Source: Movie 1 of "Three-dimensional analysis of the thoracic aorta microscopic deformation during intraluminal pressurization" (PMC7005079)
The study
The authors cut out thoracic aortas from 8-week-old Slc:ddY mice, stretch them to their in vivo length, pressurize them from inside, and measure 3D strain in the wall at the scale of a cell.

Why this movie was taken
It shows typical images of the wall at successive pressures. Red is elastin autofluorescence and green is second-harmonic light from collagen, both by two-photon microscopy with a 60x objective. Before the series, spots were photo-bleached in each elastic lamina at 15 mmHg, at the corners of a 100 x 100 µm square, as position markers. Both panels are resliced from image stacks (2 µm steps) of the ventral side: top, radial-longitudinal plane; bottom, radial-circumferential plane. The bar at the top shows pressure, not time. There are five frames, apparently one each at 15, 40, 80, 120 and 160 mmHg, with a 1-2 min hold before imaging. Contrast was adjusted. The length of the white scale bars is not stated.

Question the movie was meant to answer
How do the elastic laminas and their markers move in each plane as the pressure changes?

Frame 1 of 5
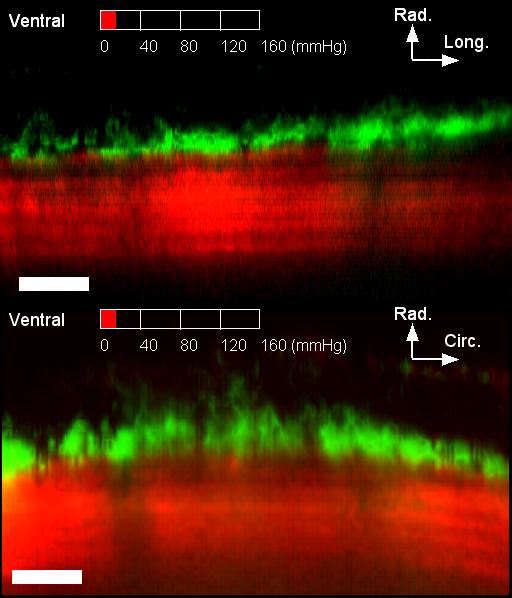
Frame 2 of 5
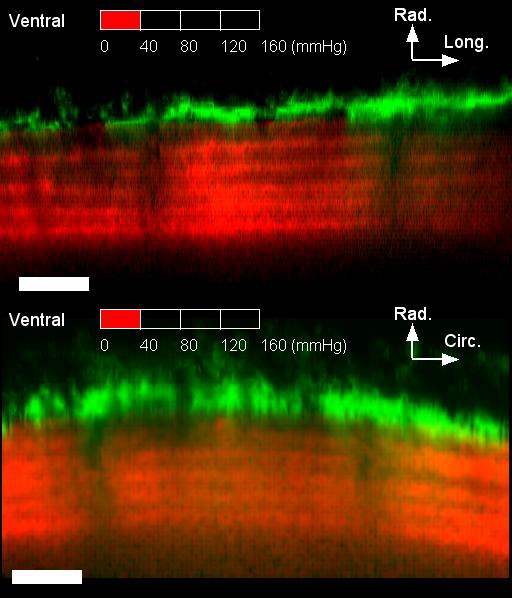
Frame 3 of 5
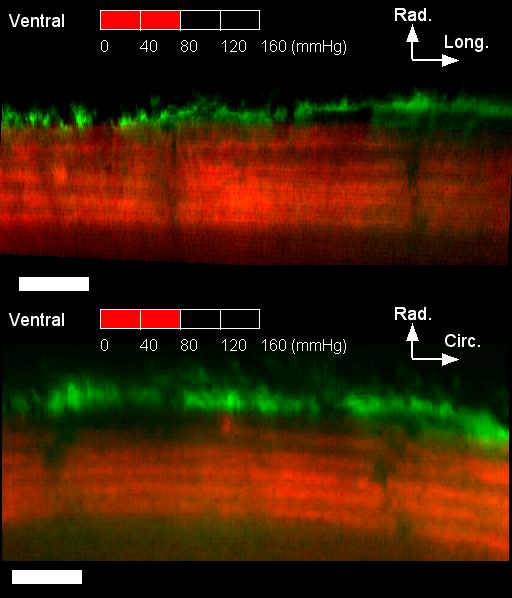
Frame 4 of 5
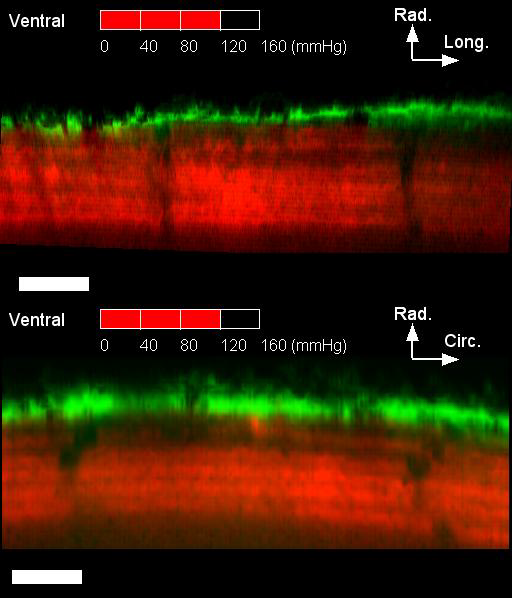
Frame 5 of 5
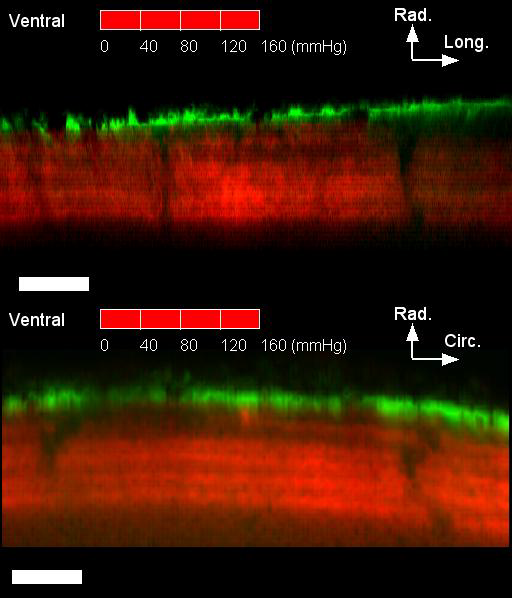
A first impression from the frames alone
Marker columns zigzag through the wall and keep that shape from 80 to 160 mmHg. Seen: the columns step one way from outermost to mid-media, and the clearer one then returns by about 10 µm toward the lumen. The pattern persists over two further pressure steps. In the other column the inner part seems slightly offset back as early as 40 mmHg, but it is faint. Inference: shear changes sign between layers, as could happen if muscle cells or elastin struts linking neighbouring laminas are tilted oppositely in successive layers and rotate as the wall distends. A constant drift during scanning would tilt a column in one direction, so a reversal is harder, though not impossible, to explain that way.

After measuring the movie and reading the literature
Aorta's elastic layers slide in opposite directions
In one inflated mouse aorta, rows of marks through the wall turn from straight to zigzag, showing that elastic layers slide past one another in directions that reverse with depth; the source paper already reports and explains this.

Two limits come first. There is one specimen and no second movie, and no reverse scan, cell label or muscle drug exists, so the cause cannot be tested here.

The aortic media is a stack of elastic sheets with muscle and collagen between them. Marks bleached through the stack at low pressure show whether the sheets stay in register when the vessel is inflated. They do not. In 2 of 2 columns and 3 of 3 frames at 80-160 mmHg, the column steps left from the outer wall to mid-wall and returns toward the lumen. The right column steps 13-17 µm and returns 9-13 µm. The left steps 5-9 µm and returns 4-9 µm. The signs hold at all six tracing settings, implanted columns are recovered within 2 µm, and 0 of 36 marker-free windows at these pressures give that shape. The longitudinal plane stays nearly straight.

Some measurements go the other way. Two of 10 marker-free windows at 40 mmHg do give a zigzag, so no early offset can be claimed. The largest marker-free kink at 120 mmHg, 7.0 µm, exceeds the left column's 6.4. The faint right marker at 15 mmHg traces differently at low smoothing, so a small starting offset is possible.

Drift would move both columns equally. Their outer steps differ by about 8 µm, and drift would have to reverse similarly in three stacks. I judge it unlikely as the sole cause. The same inequality made me drop my earlier claim that laminas slide as rigid sheets; only the shared direction remains, and drift could add to that.

The finding is already in the paper. It says markers moved differently from lamina to lamina. Fig. 2b shows these zigzags. The supplement says some laminas moved right and others left. Absolute shear is plotted and is larger in muscle-rich layers in one mouse. Fig. 8 shows opposite shear in neighbouring layers and proposes that oblique collagen fibres straighten and drag the laminas, their tilt setting the sign.

The reader puts muscle cells or elastin struts in collagen's place. The same group later found stress fibres angled opposite in sign to the largest strain in 9 of 9 regions from two mice, with both reversed in the one region of reversed shear. That supports a link between tilt and shear sign. It does not show that cells rotate or drive the shear, as the tissue was fixed. I found nothing on elastin struts. The observation is real, but reported and given a proposed mechanism by its authors.

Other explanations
1. Sample drift during the z-stack (about 4%). For: both columns step the same way. Against: drift must shift both equally, but outer-to-mid steps are 5 against 13, 9 against 17 and 9 against 17 µm, a gap of about 8 µm where the tracer errs by at most 2 µm on implants; it must also reverse at similar depths in three stacks. Not directly tested: no reverse-direction or fast scan exists, and drift plus real shear could coexist.
2. Bleaching offset already at 15 mmHg. Not the main cause: with penalties of 0.02 or more 15 mmHg steps are under 5 µm, and Fig. 1c shows straight columns. A small right-column offset is not fully excluded.
3. Wall curvature or reslicing rotation (about 2%). Tilts or splays columns one way; cannot make a same-sign reversal in both (inference).
4. Laser damage weakening layers at the marks. Contribution under 10%. The authors report lost SHG; their control used two layers in one sample, normal strains only, up to 80 mmHg, so shear was not checked.
5. Muscle cells or elastin struts rather than collagen setting the sign, about 30-40%. Not separable in this movie; they may share one tilt.

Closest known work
Nearest: PMC7005079 (source, opened): same observation, and a mechanism of the same form with collagen in place of cells or elastin struts. Nothing of substance is left as new in the observation.
PMC8154808 (Sugita 2021, opened): close to the reader's proposed check. Shear negative, positive, negative in three consecutive layers; stress-fibre angle opposite in sign to first principal strain in 9 of 9 regions (2 mice). Differs: fixed at 120 mmHg, no angles at 15 mmHg, no change of muscle tone. These are what is left untested.
PMC9126909 (cleared rat aorta, searched passages opened): all wall components under pressure; no sign reversal in the passages read.
PMC4792346 (carotid muscle orientation): only the abstract opening seen, not opened.

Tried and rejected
Rigid-sheet sliding: rejected after a check (separation range 12.4, 12.4, 12.8 µm; unequal steps).
Return in the right column only: rejected, the left returns too, more weakly.
Offset at 40 mmHg: within noise; 2 of 10 marker-free windows there give the same shape.
Alternation in every successive layer: not claimed, since the columns show one clear reversal.
Per-row centroids: worked mid-wall but jumped at the edges; replaced by path tracing.
Other literature searches on tilt in successive layers gave nothing closer.

